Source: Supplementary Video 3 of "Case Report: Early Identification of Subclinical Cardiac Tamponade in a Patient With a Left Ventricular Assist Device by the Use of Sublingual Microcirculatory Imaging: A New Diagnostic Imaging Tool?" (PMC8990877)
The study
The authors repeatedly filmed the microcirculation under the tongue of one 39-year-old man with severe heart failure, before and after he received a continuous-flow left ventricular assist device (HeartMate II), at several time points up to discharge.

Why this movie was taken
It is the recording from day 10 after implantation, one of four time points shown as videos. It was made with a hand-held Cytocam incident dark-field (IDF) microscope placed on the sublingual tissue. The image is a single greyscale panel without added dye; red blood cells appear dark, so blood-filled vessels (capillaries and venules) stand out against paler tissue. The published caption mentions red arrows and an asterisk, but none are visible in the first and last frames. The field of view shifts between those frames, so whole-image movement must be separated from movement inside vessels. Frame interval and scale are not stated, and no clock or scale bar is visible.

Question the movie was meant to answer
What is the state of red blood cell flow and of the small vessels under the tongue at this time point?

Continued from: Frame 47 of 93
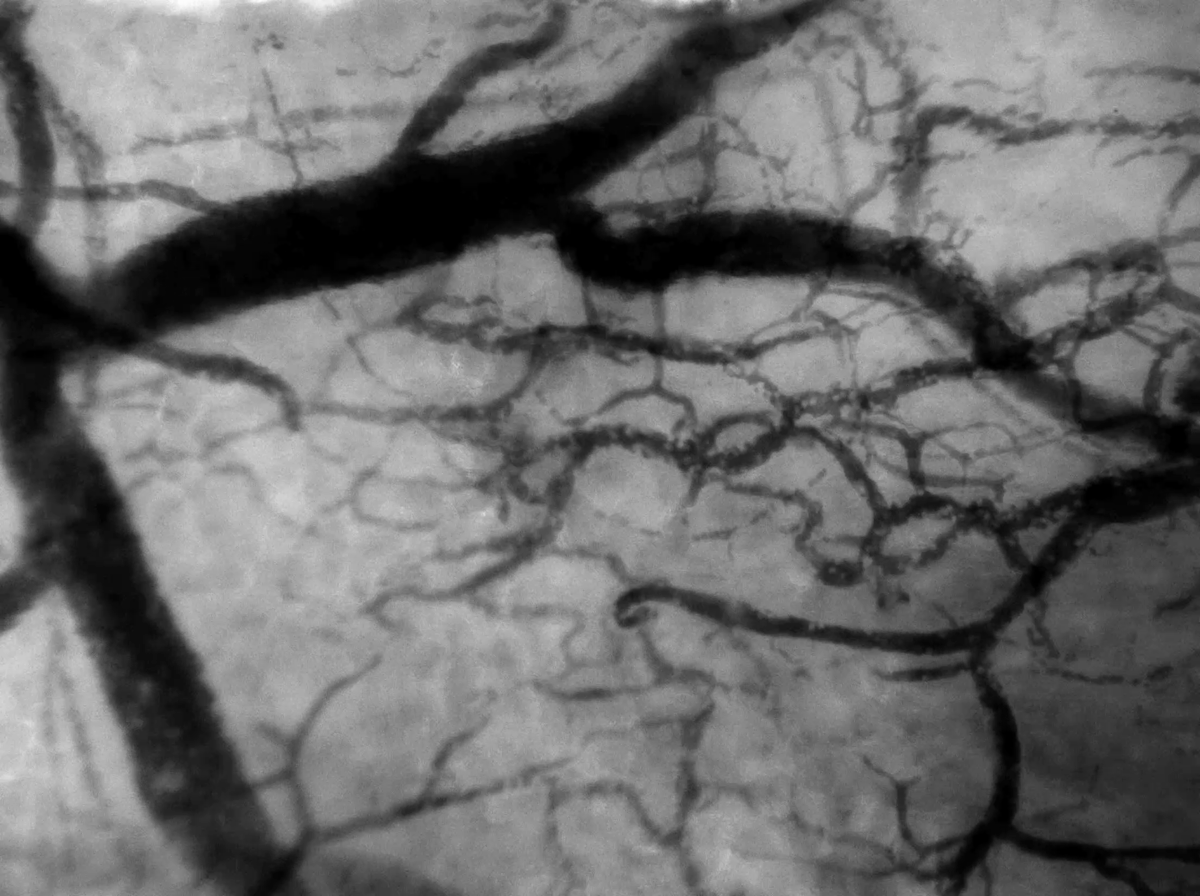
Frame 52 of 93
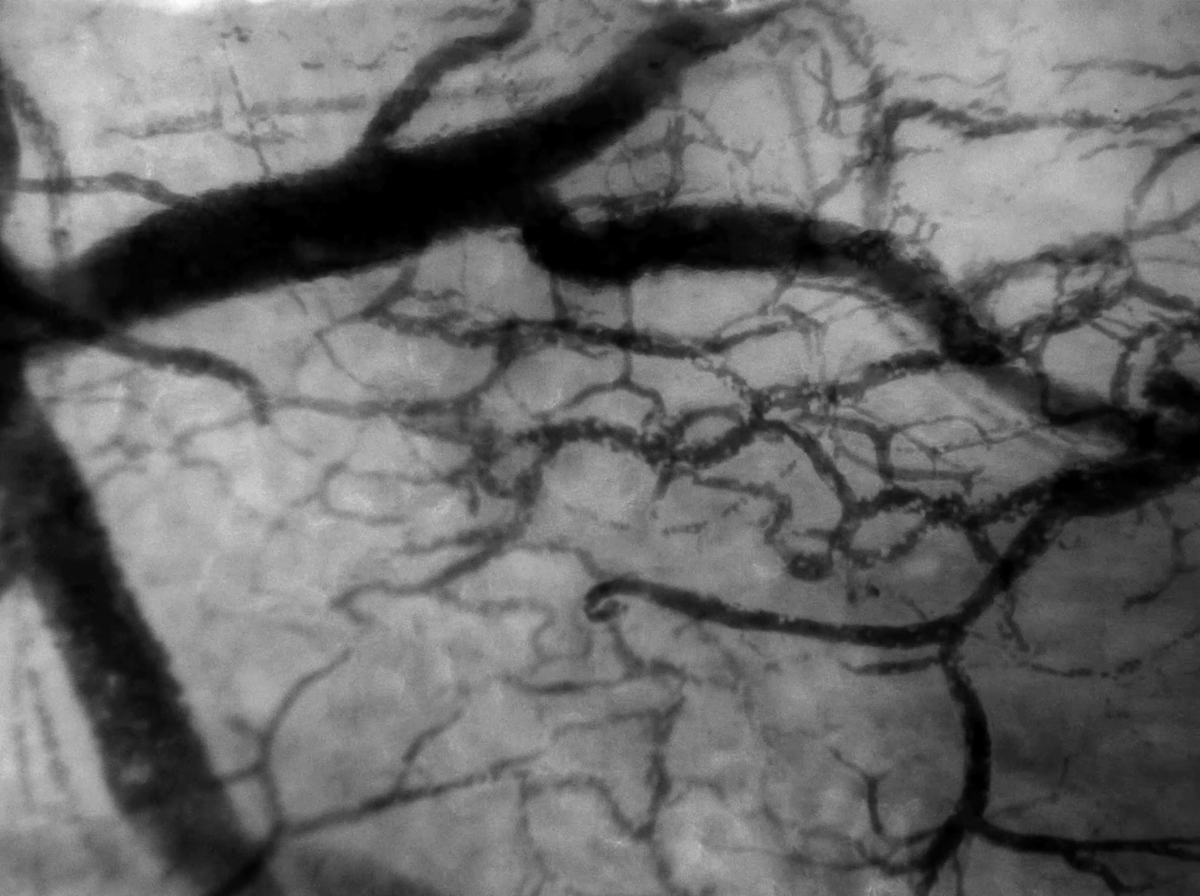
Red cells in the thin vessel beside the oblique trunk hesitate, drifting a little one way and then the other with almost no net progress. Blood filling of the bed is otherwise steady: venules keep their calibre, fine capillaries stay filled, and no branch closes or opens. The tissue slides a little further under the probe, so the side branch meeting the steep trunk is partly lost at the field edge, not emptied.

In the small venule below the confluence, the notches along the margin soften and sharpen but stay at the same places, which fits changing focus on an uneven wall and not passing clumps. The steep trunk's pale flecks also keep place with its wall.

Faint pale patches return over the oblique trunk, while a similar body slides from the tissue beside the hooked venule's junction across the venule to the tissue beyond. They are probably surface material, so they do not show flow in the trunk.

The persistent filling argues against widespread capillary emptying; it does not measure how fast cells travel.

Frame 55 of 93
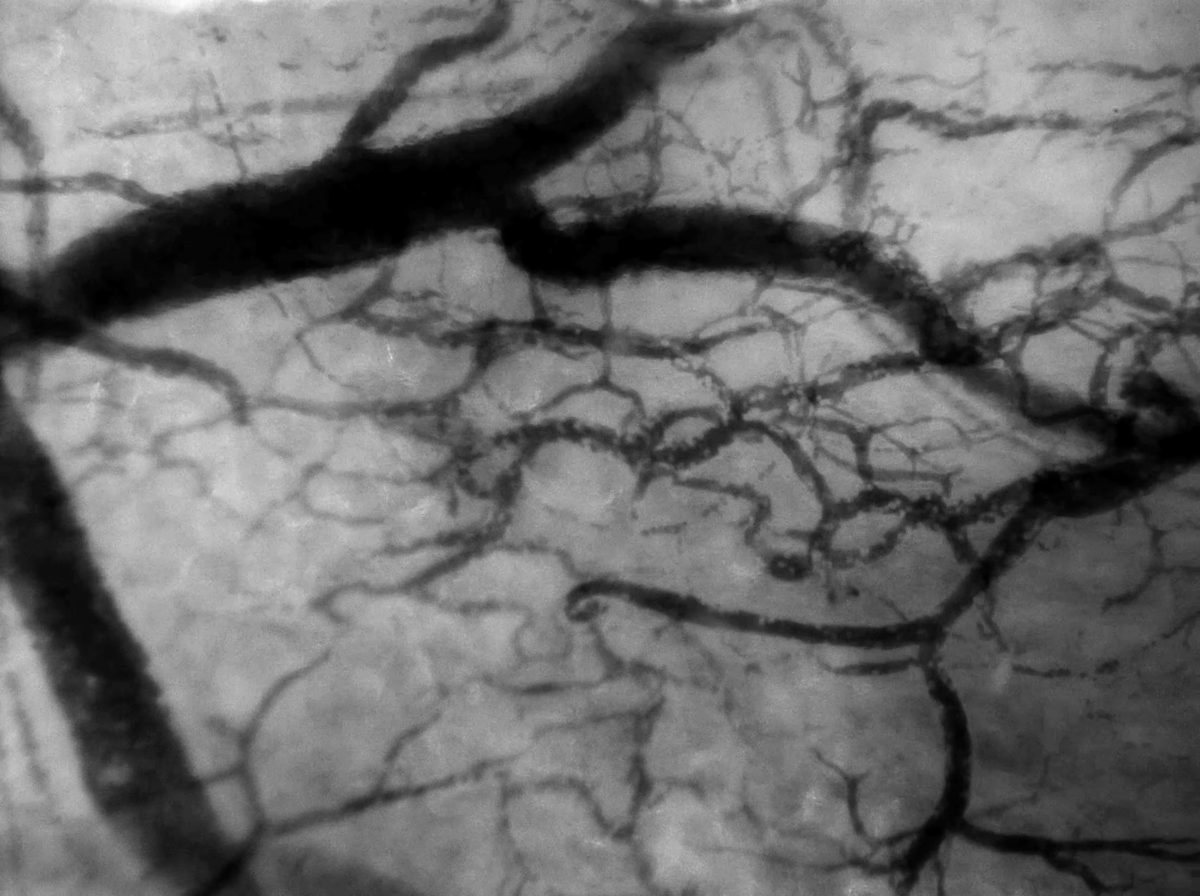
Red cells in the thin vessel beside the oblique trunk now surge backward, away from the confluence, covering roughly a quarter of the trunk's width in three frames. This is the clearest reversal so far. The pale bodies over the mucosa nearby turn the same way, so a change in probe pressure may be pushing both the saliva film and the blood, although weak driving pressure may also let the blood reverse easily.

The steep trunk's two clearest pale flecks persist through the interval and slide sideways about as far as the nearby capillary branch point, so they keep nearly the same place relative to the vessel wall. They are probably scatter from tissue or wall overlying the column, although adherent white cells could look the same. This does not show that the trunk is stagnant, because densely packed red cells can stream past without leaving a trackable mark.

The central venules keep their bead pattern and give no sign of flow. Calibres and capillary filling are unchanged as the tissue drifts.

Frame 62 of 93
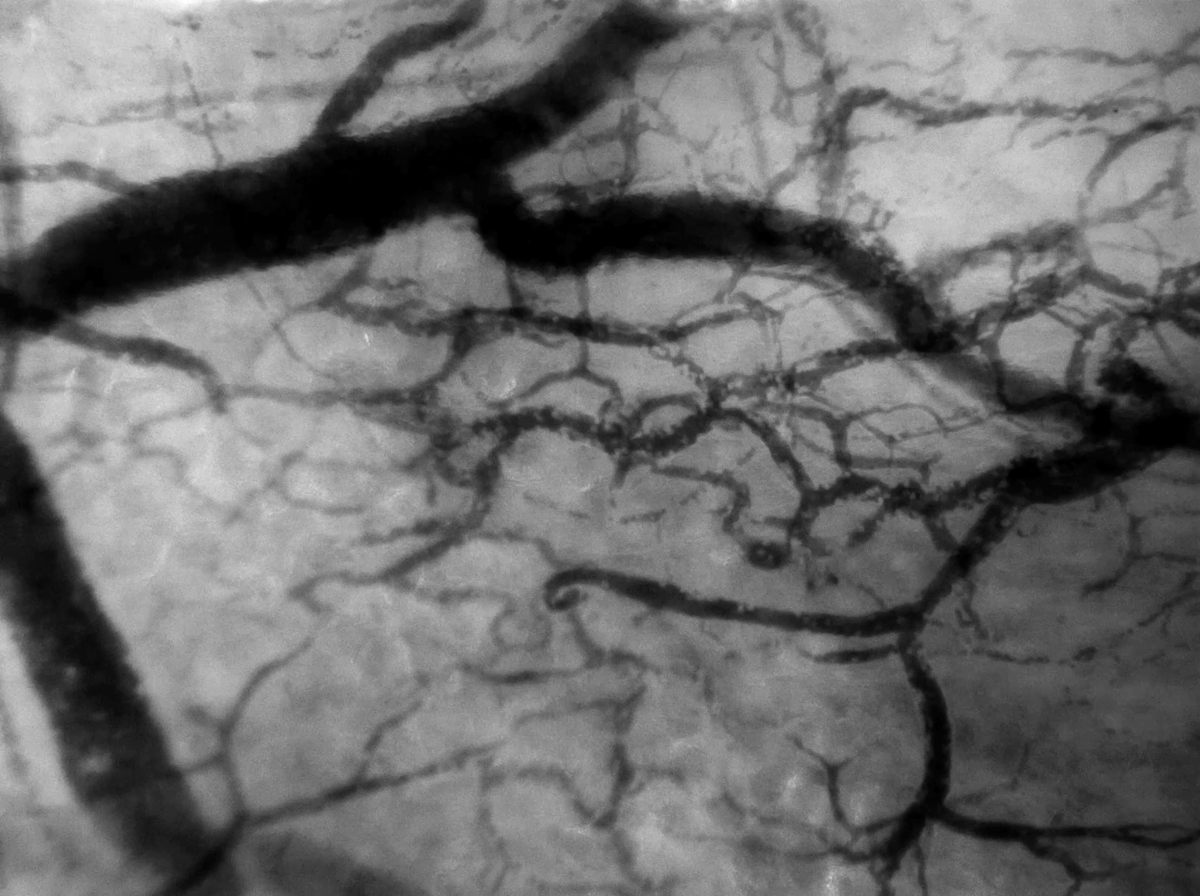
Red cells in the thin vessel beside the oblique trunk continue to run away from the confluence for the first half of the interval, then halt and slip slightly back. The mucosal network stays filled and its vessels hold their calibre, so this reversal is local and not accompanied by emptying of the bed. The trunks, capillary branch points and hooked venule slide together, which is tissue or probe movement.

The steep trunk's pale flecks persist and travel with its wall, as overlying scatter or adherent cells would. The small venule below the confluence keeps its notches along the same stretch before the bend, varying mostly in sharpness, so an uneven margin seen at changing focus explains them.

The central venules also keep their beads in place while their loops hold shape. Standing cells, an uneven wall and unresolved fast streaming all remain possible there. Sustained filling is better supported than any particular grade of flow, except in the thin vessel, where flow is slow and changes direction.

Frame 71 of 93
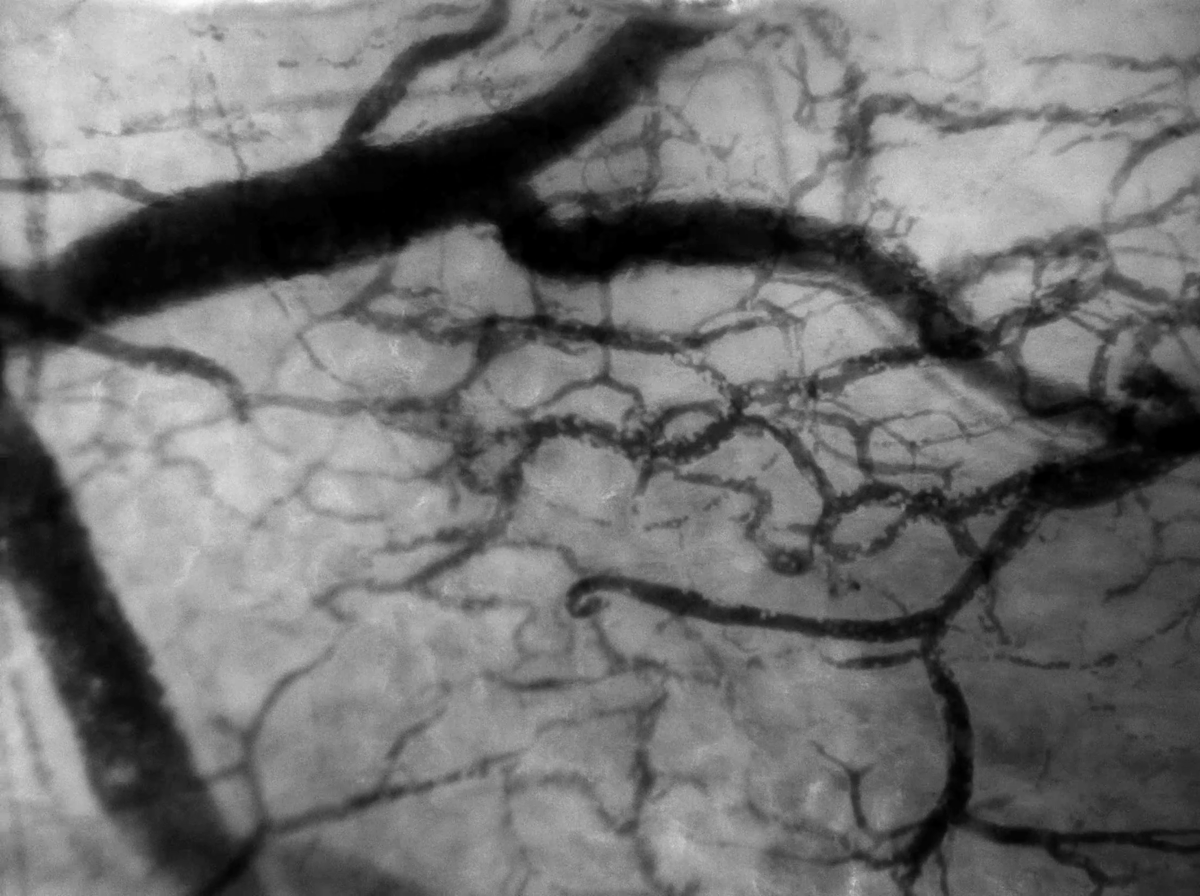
Red cells in the thin vessel beside the oblique trunk stand nearly still for most of the interval and only at its end start toward the confluence again. This is a real pause in one small vessel, not merely a failure to see movement, because the same segments moved visibly before.

Pale breaks appear to travel down the branch below the hooked venule's junction, as if plasma gaps were passing. A companion spot keeps step with them over the bare tissue alongside, however, so all are probably surface material sliding over the mucosa. They give no direction of flow.

The coiled capillary end beside the central loops stays filled, with only a trivial dip in contrast at the end, and the central venules keep their bead pattern. The feeder across the oblique trunk loses most of the contrast of its pale gaps as the steep trunk's flecks also fade; such joint softening suits a change of focal depth. The faint vessel crossing near that feeder has drifted into view, not been recruited.

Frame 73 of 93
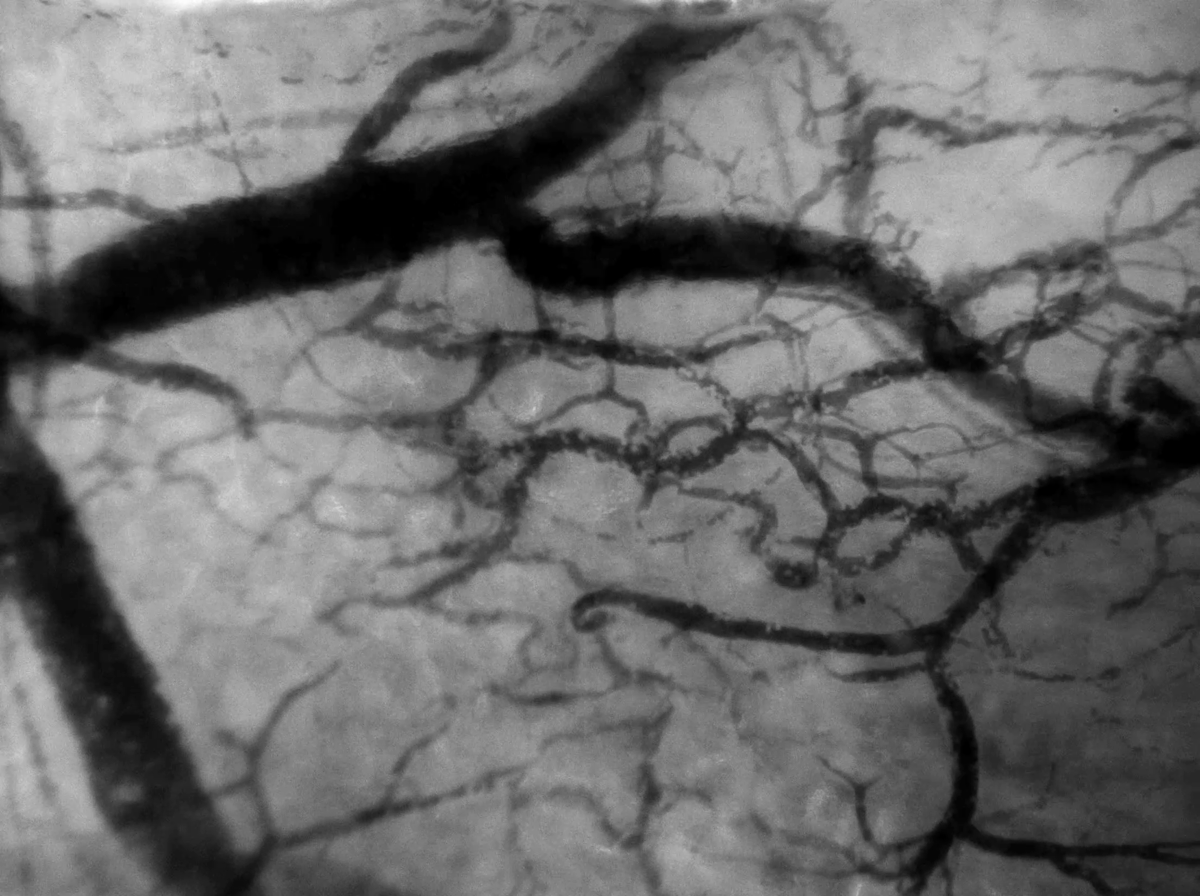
Red cells in the thin vessel beside the oblique trunk move quickly toward the confluence again, by about a fifth of the trunk's width in two frames, after standing almost still. Such an abrupt restart fits release of a pressure on the tissue, or a change in the small pressure difference that drives this vessel; neither is measured here.

The rest of the bed keeps its red cell filling. The trunks, tributaries and capillary branch points slide together by a small amount, which is tissue or probe movement, and no vessel narrows, empties or opens. The coiled capillary end stays darkly filled.

A pale patch lies first over the branch below the hooked venule's junction, and another then appears across the hooked venule while similar ones lie over tissue on both sides, so these are probably surface bodies rather than plasma gaps. The hooked venule's small specks keep their places along its column. The steep trunk's flecks again travel with its wall.

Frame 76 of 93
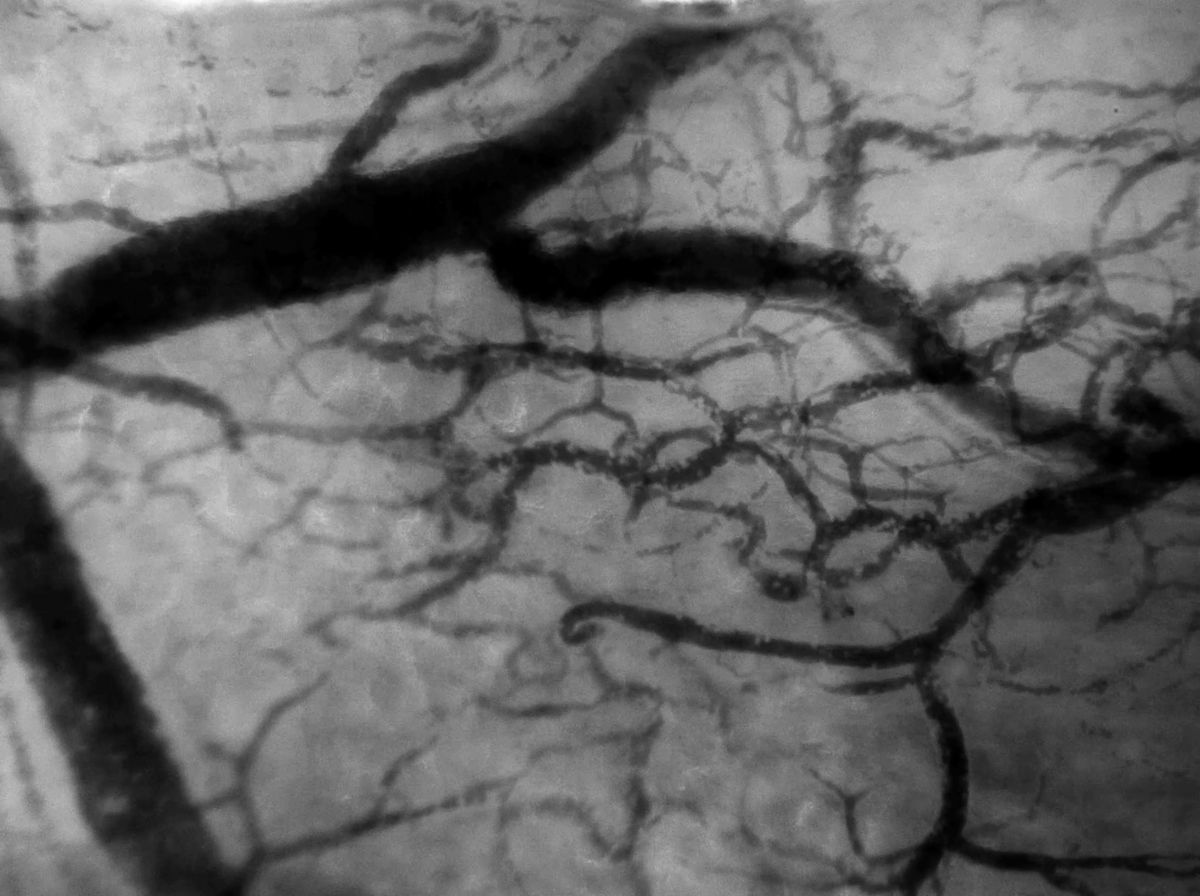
Red cells in the thin vessel beside the oblique trunk slow after their restart and slip back a little, so its flow remains intermittent. Elsewhere I see no new event in the blood. The thin capillary just below the oblique trunk stays segmented, with its clearest pale interruption at the same place along its course while contrast rises and falls. Plasma between stationary or very slow cells, or a short stretch out of focus, would look like this; moving single-file cells should have shifted the break.

The trunks, loops and fine mesh slide together, which is tissue or probe movement, and calibres and filling are kept. The coiled capillary end stays dark. The hooked venule's small specks hold their places, and pale bodies passing over it also lie on neighbouring tissue, so neither marks flow. The steep trunk's clearest fleck travels with its wall.

Continued filling fits a bed that holds its blood, but filling alone does not prove brisk perfusion.

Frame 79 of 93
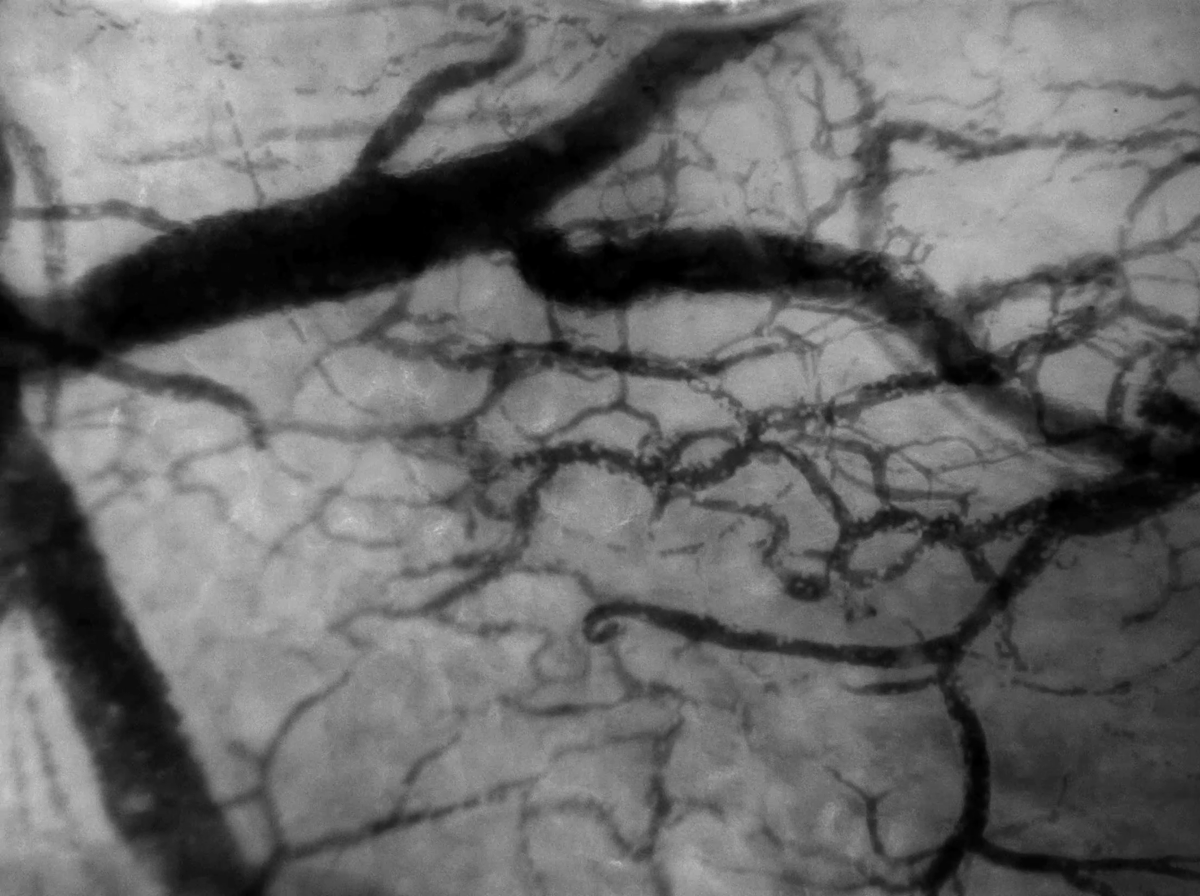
The mucosal bed stays filled with red cells, and no vessel opens, empties or changes calibre. In the thin vessel beside the oblique trunk the cells are almost still and then move slightly toward the confluence again. Tissue or probe drift brings back the side branch at the steep trunk, which I had described as lost at the field edge. It returns dark and broad, so its red cell column is still present, which supports drift rather than emptying as the reason it went out of view. Whether it joins the trunk or only crosses it remains unclear.

The steep trunk's pale flecks again slide with its wall, as overlying scatter or adherent cells would. Its finely scalloped margin also looks much the same throughout, so neither feature shows flow in this trunk. Fine capillaries beside it keep their course and filling, and the coiled capillary end remains dark. The central venules keep the same beads along their walls, which is equally compatible with standing cells, an uneven wall or unresolved fast streaming.

